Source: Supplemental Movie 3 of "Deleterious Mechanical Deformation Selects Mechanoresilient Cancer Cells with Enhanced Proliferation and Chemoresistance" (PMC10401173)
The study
The authors push suspended human cancer cells through microfluidic channels with capillary-sized gaps and test how this squeezing affects the cells.

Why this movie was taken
It is a close-up of the microfluidic deformation assay, in which cells are driven by flow between rows of small pillars made of PDMS (a clear silicone). The cells are MCF7, a human breast cancer line, in suspension. The view is greyscale transmitted light with no fluorescent marker named. It is one narrow panel with black borders; two pillars flank a gap labelled 5 µm. The paper gives the channel height as 10 µm. The white arrow should mark flow direction (upward), as in the paper's other movies. No clock, frame interval or separate scale bar is given. The paper captions five movies but supplies seven files, so the match is not certain: this is probably one part of the two-part Movie S3, but it could be Movie S1, which shows the same assay.

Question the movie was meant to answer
What happens to the shape and outline of an MCF7 cell as flow carries it through a gap narrower than the cell?

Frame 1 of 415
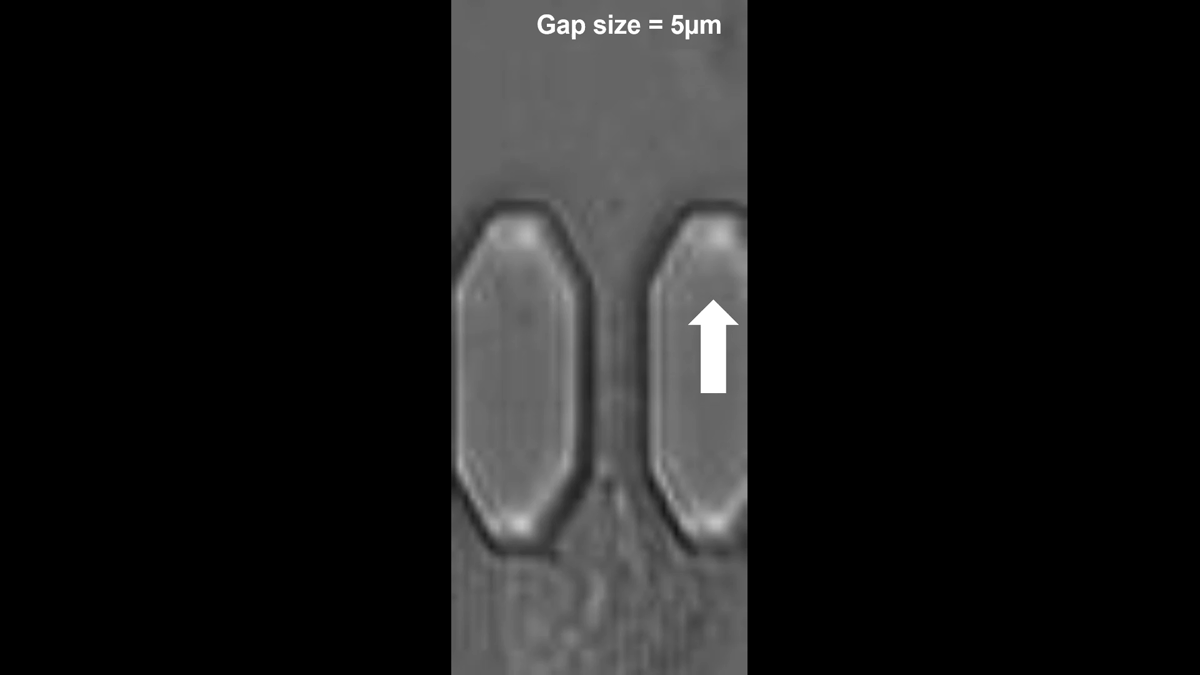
The system is a suspended MCF7 breast cancer cell that flow has already begun to push into a slit about as wide as a small capillary. Detached MCF7 cells are reported at 14-27 µm across (PMC6680956), so the 10 µm channel height should already flatten them, and a 5 µm gap demands a much larger deformation. Three parts of the cell share that load. The actomyosin cortex under the membrane sets tension and resists fast shape change. The plasma membrane can barely stretch, so extra surface must come from folds and microvilli. The nucleus, usually the largest and stiffest organelle, often limits passage in other confinement assays. As pressure builds behind a cell plugging the gap, the cytoplasm should be forced forward first. The experiment asks whether the cell elongates smoothly, or whether its membrane detaches from the cortex and swells into blebs.

A faint, curved front already spans the gap about halfway along the slit. Behind it the slit looks nearly clear of granules, while granular cell material converges through the funnel from a body about three gap widths wide that runs out of view upstream. The rear margin and nucleus cannot be traced, so the cell's full size and its shape before entry are not recorded.

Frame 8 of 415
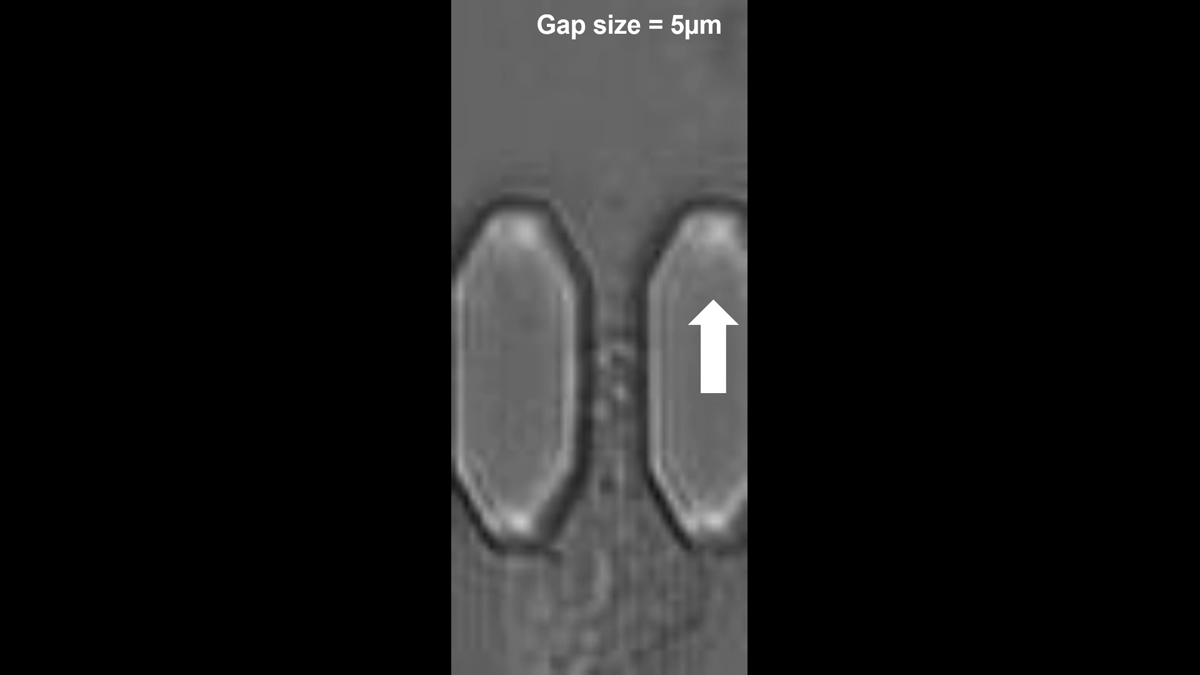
The cell is being forced deeper into the slit front first. Its rounded leading edge gains just over half a gap width and has advanced well along the straight part, while granular cell material still fills the funnel behind it.

Advance is quick and steady until about frame 7, then drops to roughly half that speed. The cytoplasm flows faster than the leading edge moves: the tip starts nearly clear of granules, and granules, probably organelles or vesicles, then catch up and crowd behind it. One granule nearer the middle overtakes another near the pillar wall, so the interior is shearing like a fluid, with wall drag probably holding back the periphery.

The slowing suggests that a less deformable load, possibly the nucleus, or rising cortical tension is taking up more of the driving pressure, but no nuclear outline is clear. The smooth cap could be cortex-backed or bleb-like; no separate bleb is visible.

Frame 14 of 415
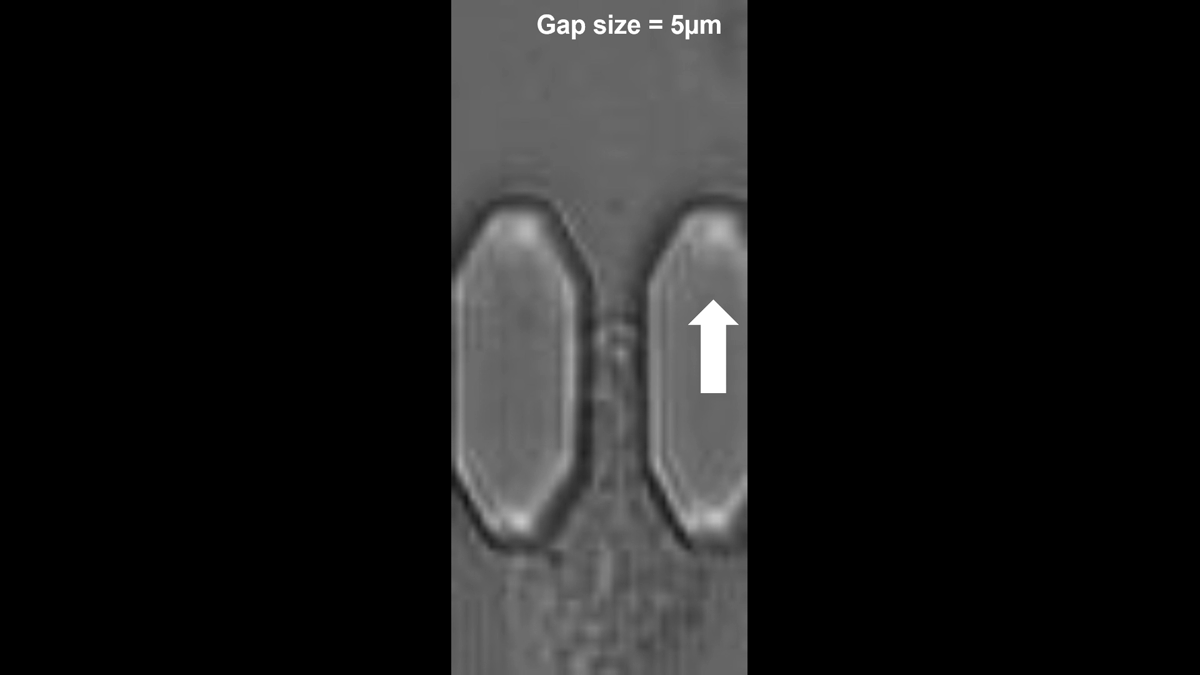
The cell has settled into creep: its leading edge gains only about a quarter of a gap width over these six frames, about half its entry speed. A quick entry followed by creep is how viscoelastic cells behave in micropipette aspiration. Here, probably, the cortex and cytoskeleton yield gradually while more cell body is drawn in from the funnel, which is still full.

Inside, the cytoplasm keeps shearing. The central granule travels about twice as far as the tip and halves its distance to it, while the granule beside the pillar wall lags and fades into the texture behind. This suggests a fountain-like flow, with the core running forward and material near the tip spreading toward the slower edges, though only two granules can be followed.

The front remains one smooth cap with no separate bleb. No nuclear outline is visible, so whether the nucleus limits the pace remains open.

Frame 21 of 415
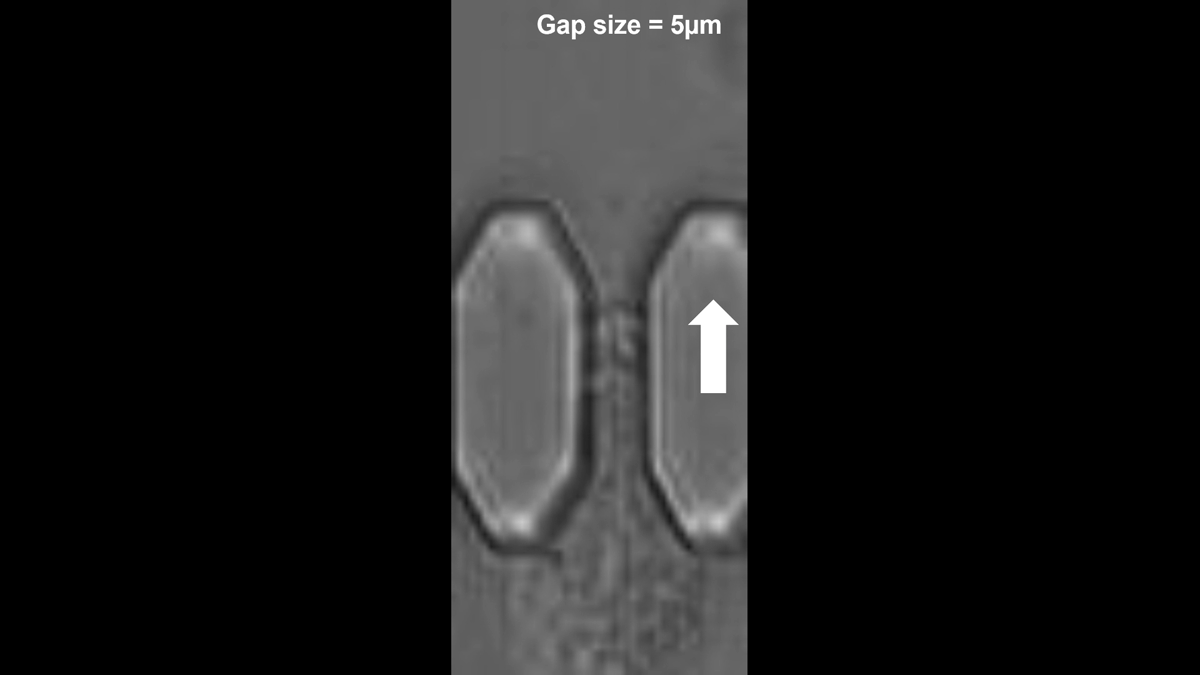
The cell keeps creeping, a little more slowly than before. Its smooth leading edge gains roughly a fifth of a gap width and approaches the place where the slit widens, while cell material still fills the funnel behind. With no end to the creep, a hard block looks unlikely so far. More probably, the cortex and cytoskeleton yield as fast as the pressure allows.

The internal flow has changed. The central granule first closes in on the tip, then stops gaining on it and gives way to an oblique streak slanting back toward one pillar wall. That would fit the suggested fountain flow, with core material turning outward near the cap, though overlapping granules or compression could mimic it. A paler patch near the other wall moves forward about as far as the tip, so the periphery there is dragged along rather than stuck.

No bleb or nuclear outline can be identified, so the nucleus's contribution stays open.

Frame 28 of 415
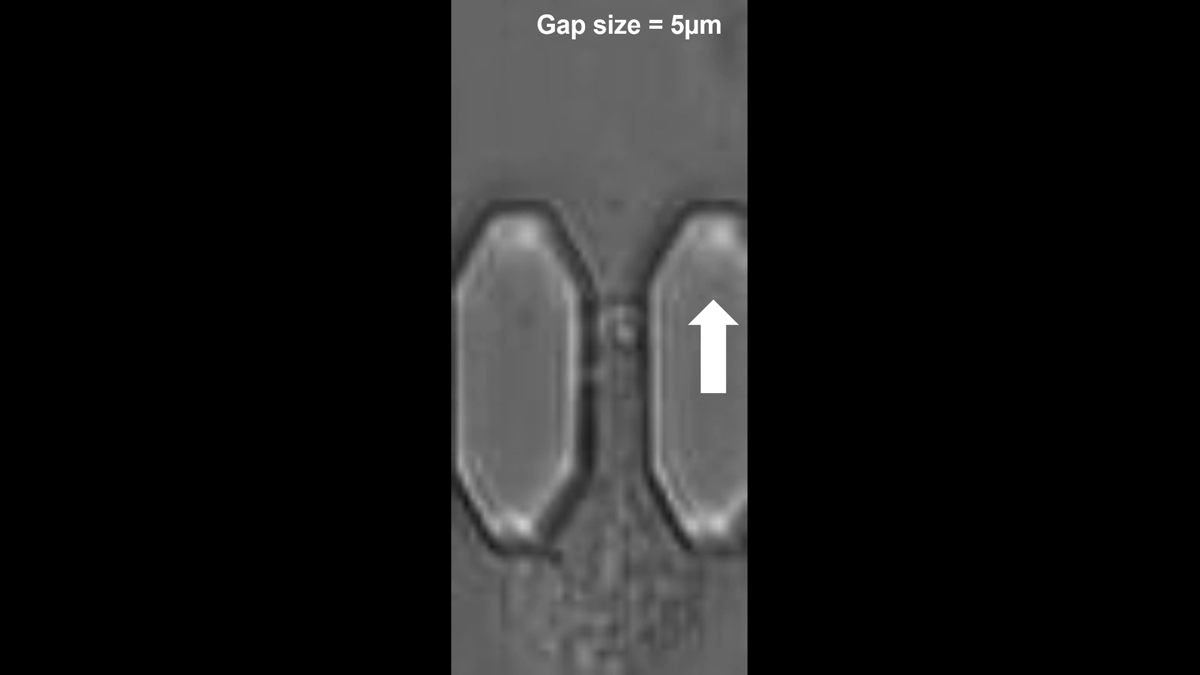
The cell's creep goes on decaying: its leading edge gains about a seventh of a gap width, against a fifth over the previous interval of the same length, and now sits just short of where the slit widens. The decline is gradual, as expected of a viscoelastic body under a steady load, so no sudden obstacle needs to be invoked. Stretched cortex, friction along the walls or a stiff nucleus in the still-full funnel could each contribute, and none can be singled out here.

The cytoplasm still outruns the cap. A rounded granule advances steadily by about a fifth of a gap width and closes on the tip, while the pale patch by the opposite wall moves less. The oblique streak has resolved into this granule and a curved band beneath the cap, so it was weaker evidence for outward-turning flow than I suggested. The band may be cytoplasm lining the cap or an optical edge effect; it does not establish an intact cortex. No separate bleb has formed.

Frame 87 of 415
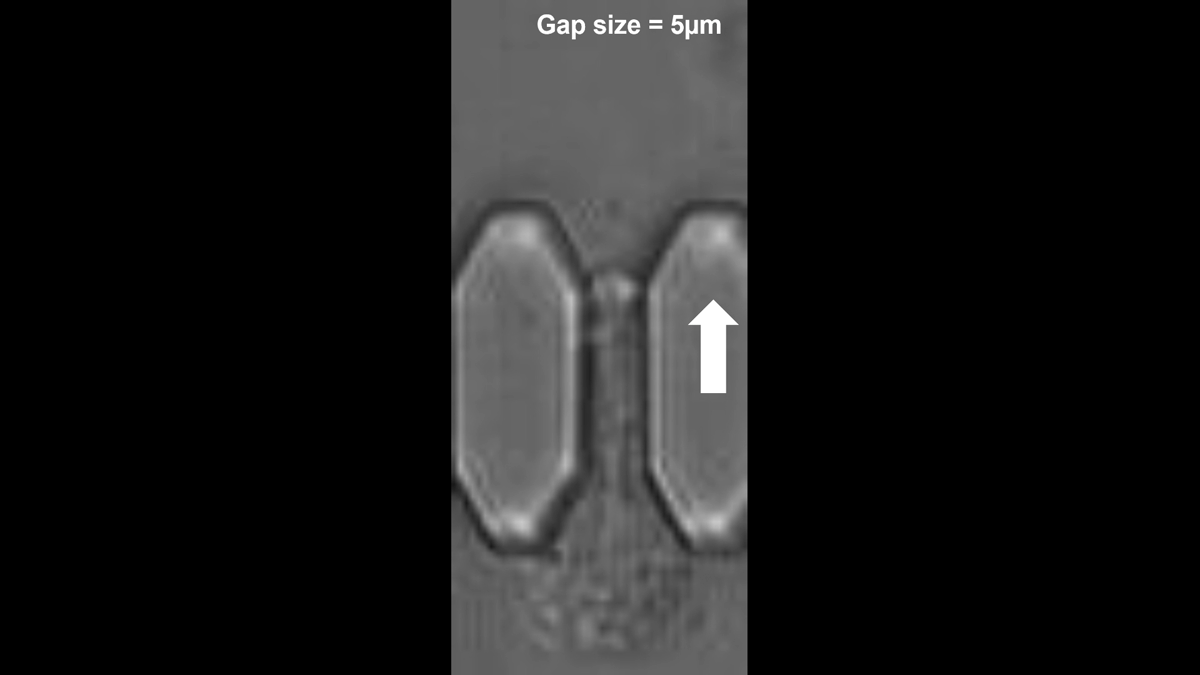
The cell is still creeping forward, and its tip now reaches the far end of the straight slit. The leading edge gains just under half a gap width over this interval, most of it by frame 60, and moves even more slowly afterward. Flow is drawing the rest of the body in: the rear, which ran out of view at frame 28, now shows as a rounded, granular margin upstream. If the gap is truly 5 µm, the cell spans roughly 25-30 µm, a narrow neck with a wider bulb behind.

The granule near the tip closed most of its remaining distance before frame 60. Since then it, the pale patch by the wall and the cap have advanced almost equally, so the front now moves more like a plug and internal shear has faded.

The bulb probably sets the pace, since it must still narrow; it may hold the nucleus, though no nuclear outline shows. The cap stays one continuous dome with no separate bleb, even as the walls begin to diverge.

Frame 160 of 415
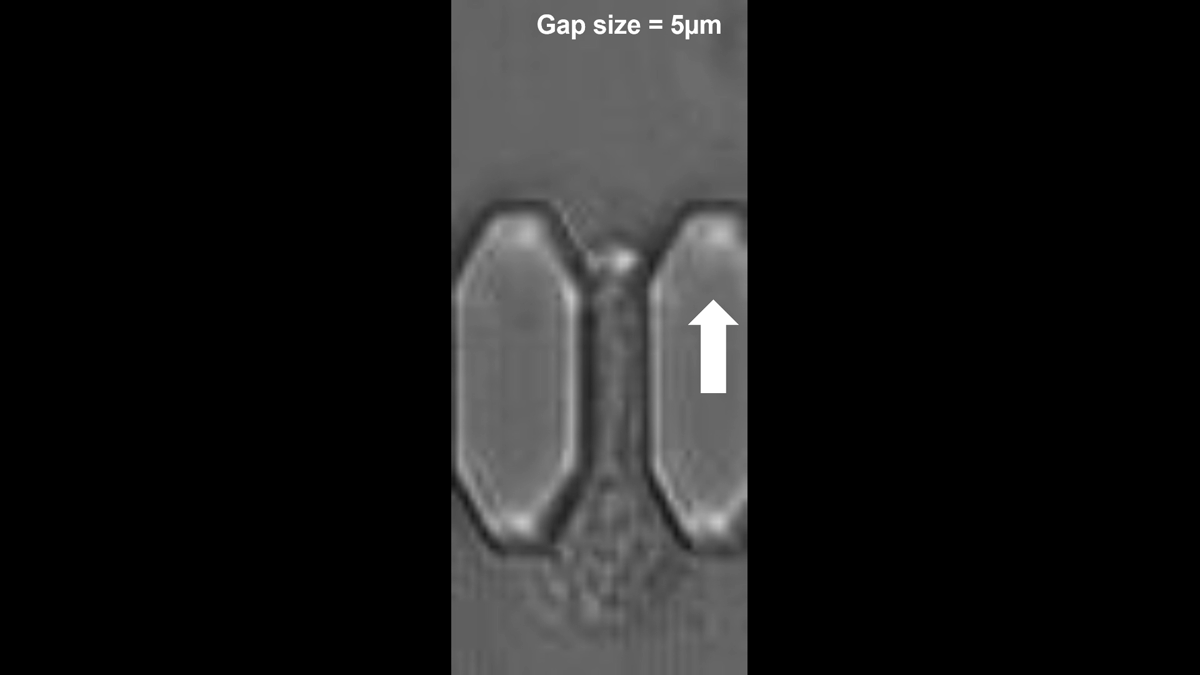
Flow is carrying the cell forward at a slow, fairly steady pace, and its cap now bulges into the widening exit while the rear bulb is drawn into the funnel. Tip and rear each advance by a little over a third of a gap width, so the cell is now translating more than lengthening. The bulb now sits deeper between the tapered pillar ends, but most of it has yet to narrow, so it probably still sets the pace. No nuclear outline shows, so a lodged nucleus remains a guess.

The pale patch by the wall gains on the tip and thins into a faint oblique streak, so the front is less plug-like than I suggested: cytoplasm probably still slips forward within it. The bright spot at the cap is continuous with the rounded granule that caught up with the tip by about frame 60, so one refractile granule has stayed beside the leading edge. It has brightened as the cap left the slit, probably because the curved surface there adds focusing. Even where the walls no longer confine it fully, the cap stays a low dome with no distinct bleb, although a faint arc ahead of the bright tip leaves its exact edge uncertain.

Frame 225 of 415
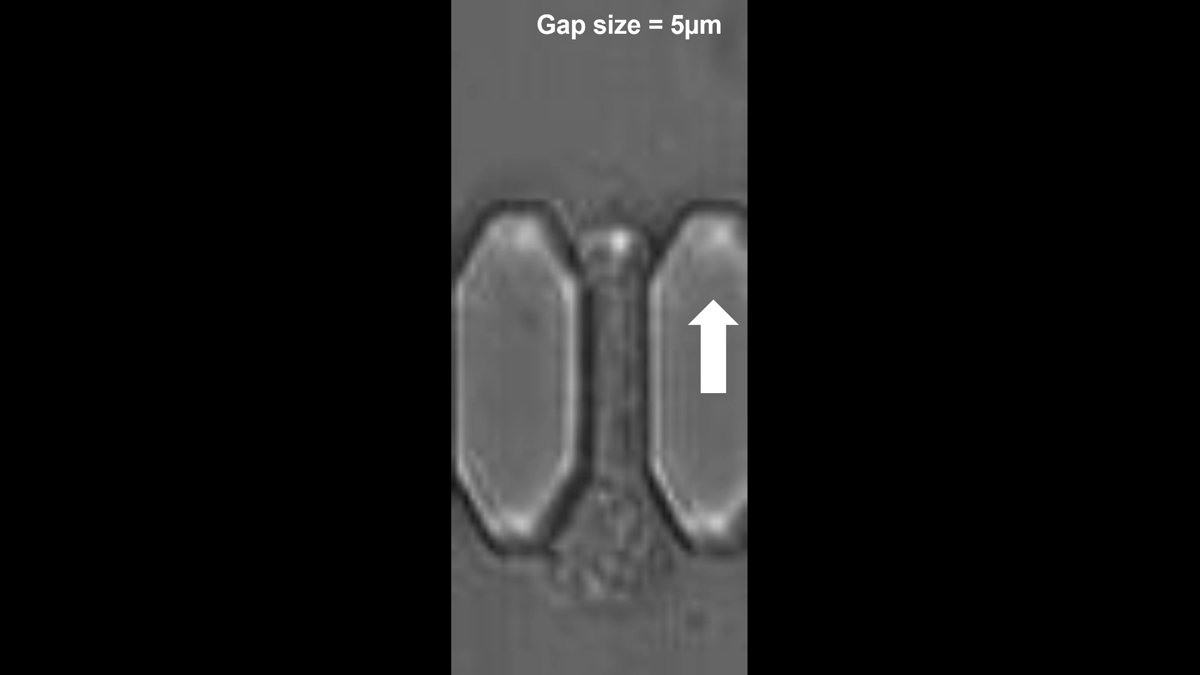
The cell is emerging from the slit as a short column while its rear is drawn further into the funnel. Tip and rear each advance by just under a third of a gap width, so the cell still translates with little net lengthening. The pace falls gradually across the interval, to about half by its end, but the tip does not stop. Much of the bulb remains upstream, and squeezing it through the entrance probably still limits the pace.

The emerging head has a low, blunt cap and nearly parallel sides, one standing clear of the diverging wall. It stays close to slit width instead of spreading to fill the exit. A cortex still under tension could hold it this way, though slow recovery of the deformed cytoplasm could too.

The bright granule stays compact, off-centre and fixed beside the tip, so the front cytoplasm now moves with little internal flow. The outline shows no distinct bleb, and no nucleus is identifiable.

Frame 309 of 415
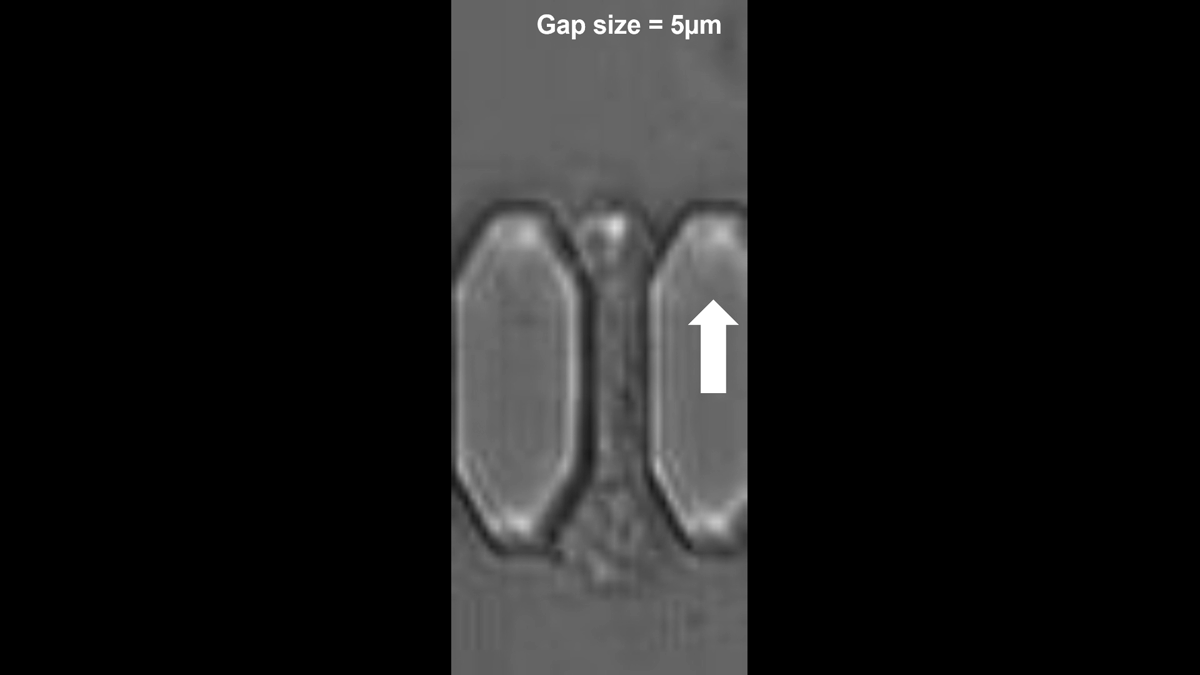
The cell is still passing through by slow translation. Over this longer interval the tip advances by about a fifth of a gap width and the rear by about a quarter. The pace eases gradually to about half that of the previous interval, without a pause. The rear bulb is now smaller, trailing off in an irregular taper, so more cell body has entered the slit. What remains in the funnel probably still resists passage, with wall friction along the filled slit a possible contributor.

The head has changed from a blunt, parallel-sided column to a rounder dome that leans out toward one diverging wall. This weakens my earlier reading that the head stays at slit width: the released front can spread, though slowly, as expected if cortex and cytoplasm recover viscoelastically or are pushed out from behind.

Beside the bright granule, a dim rounded patch with a paler rim persists, possibly a vesicle or vacuole. A smooth zone along the other flank could be granule-poor cytoplasm, a bleb-like bulge or an optical fringe. No distinct bleb or nucleus can be identified.

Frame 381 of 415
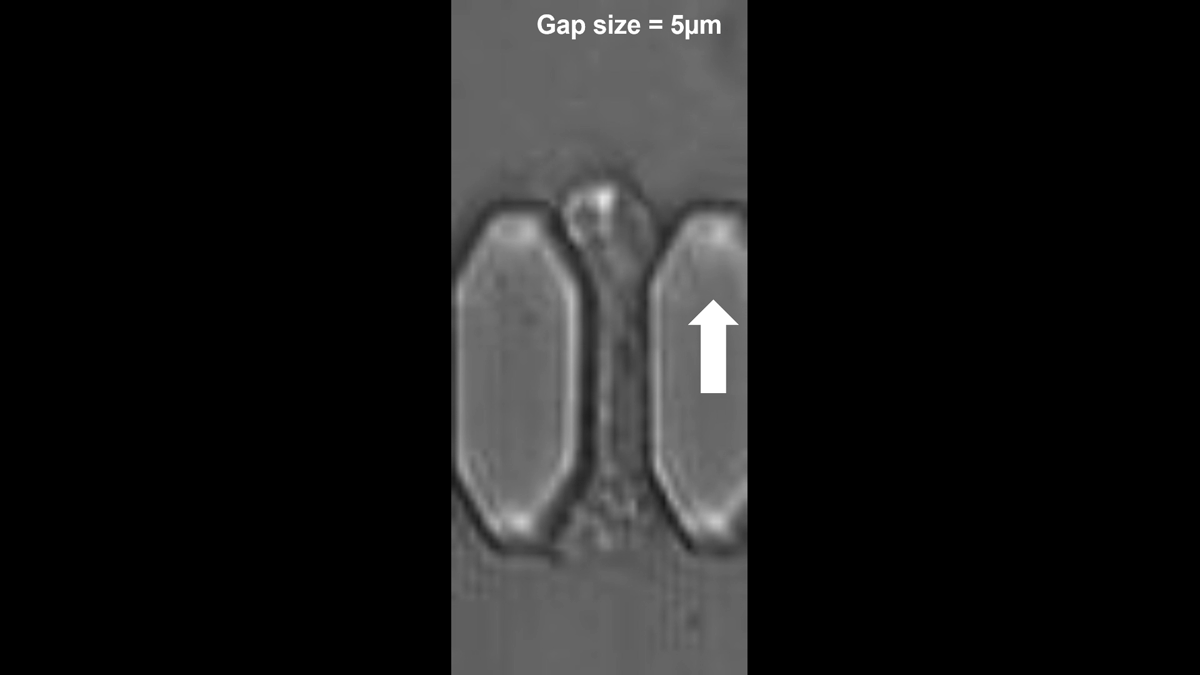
The cell slips forward abruptly and then passes faster, inflating on the exit side as its body is transferred through the slit. Until frame 353 it creeps at its slowest pace. Within about four frames, by frame 357, head and rear jump together by about a tenth of a gap width, more than ten times faster than before. Afterward the cell keeps moving at three to four times its former pace, without pausing, so tip and rear have each gained about two fifths of a gap width in all. Something resisting passage probably gave way: a stiff part such as the nucleus clearing the entrance, loss of a wall contact, or simply less material left to narrow. A rise in driving pressure would look the same, and no nucleus is visible.

The head now swells beyond slit width and has two unlike sides: a granular one, where the bright granule and dim, pale-rimmed patch persist, and a smoother one with a thin convex edge. That edge has moved outward with the cell, so an optical fringe alone now looks unlikely. The smooth side could be a broad bleb or granule-poor cytoplasm still backed by cortex. Its wide connection to the neck and gradual growth leave this unresolved without a membrane or actin marker.

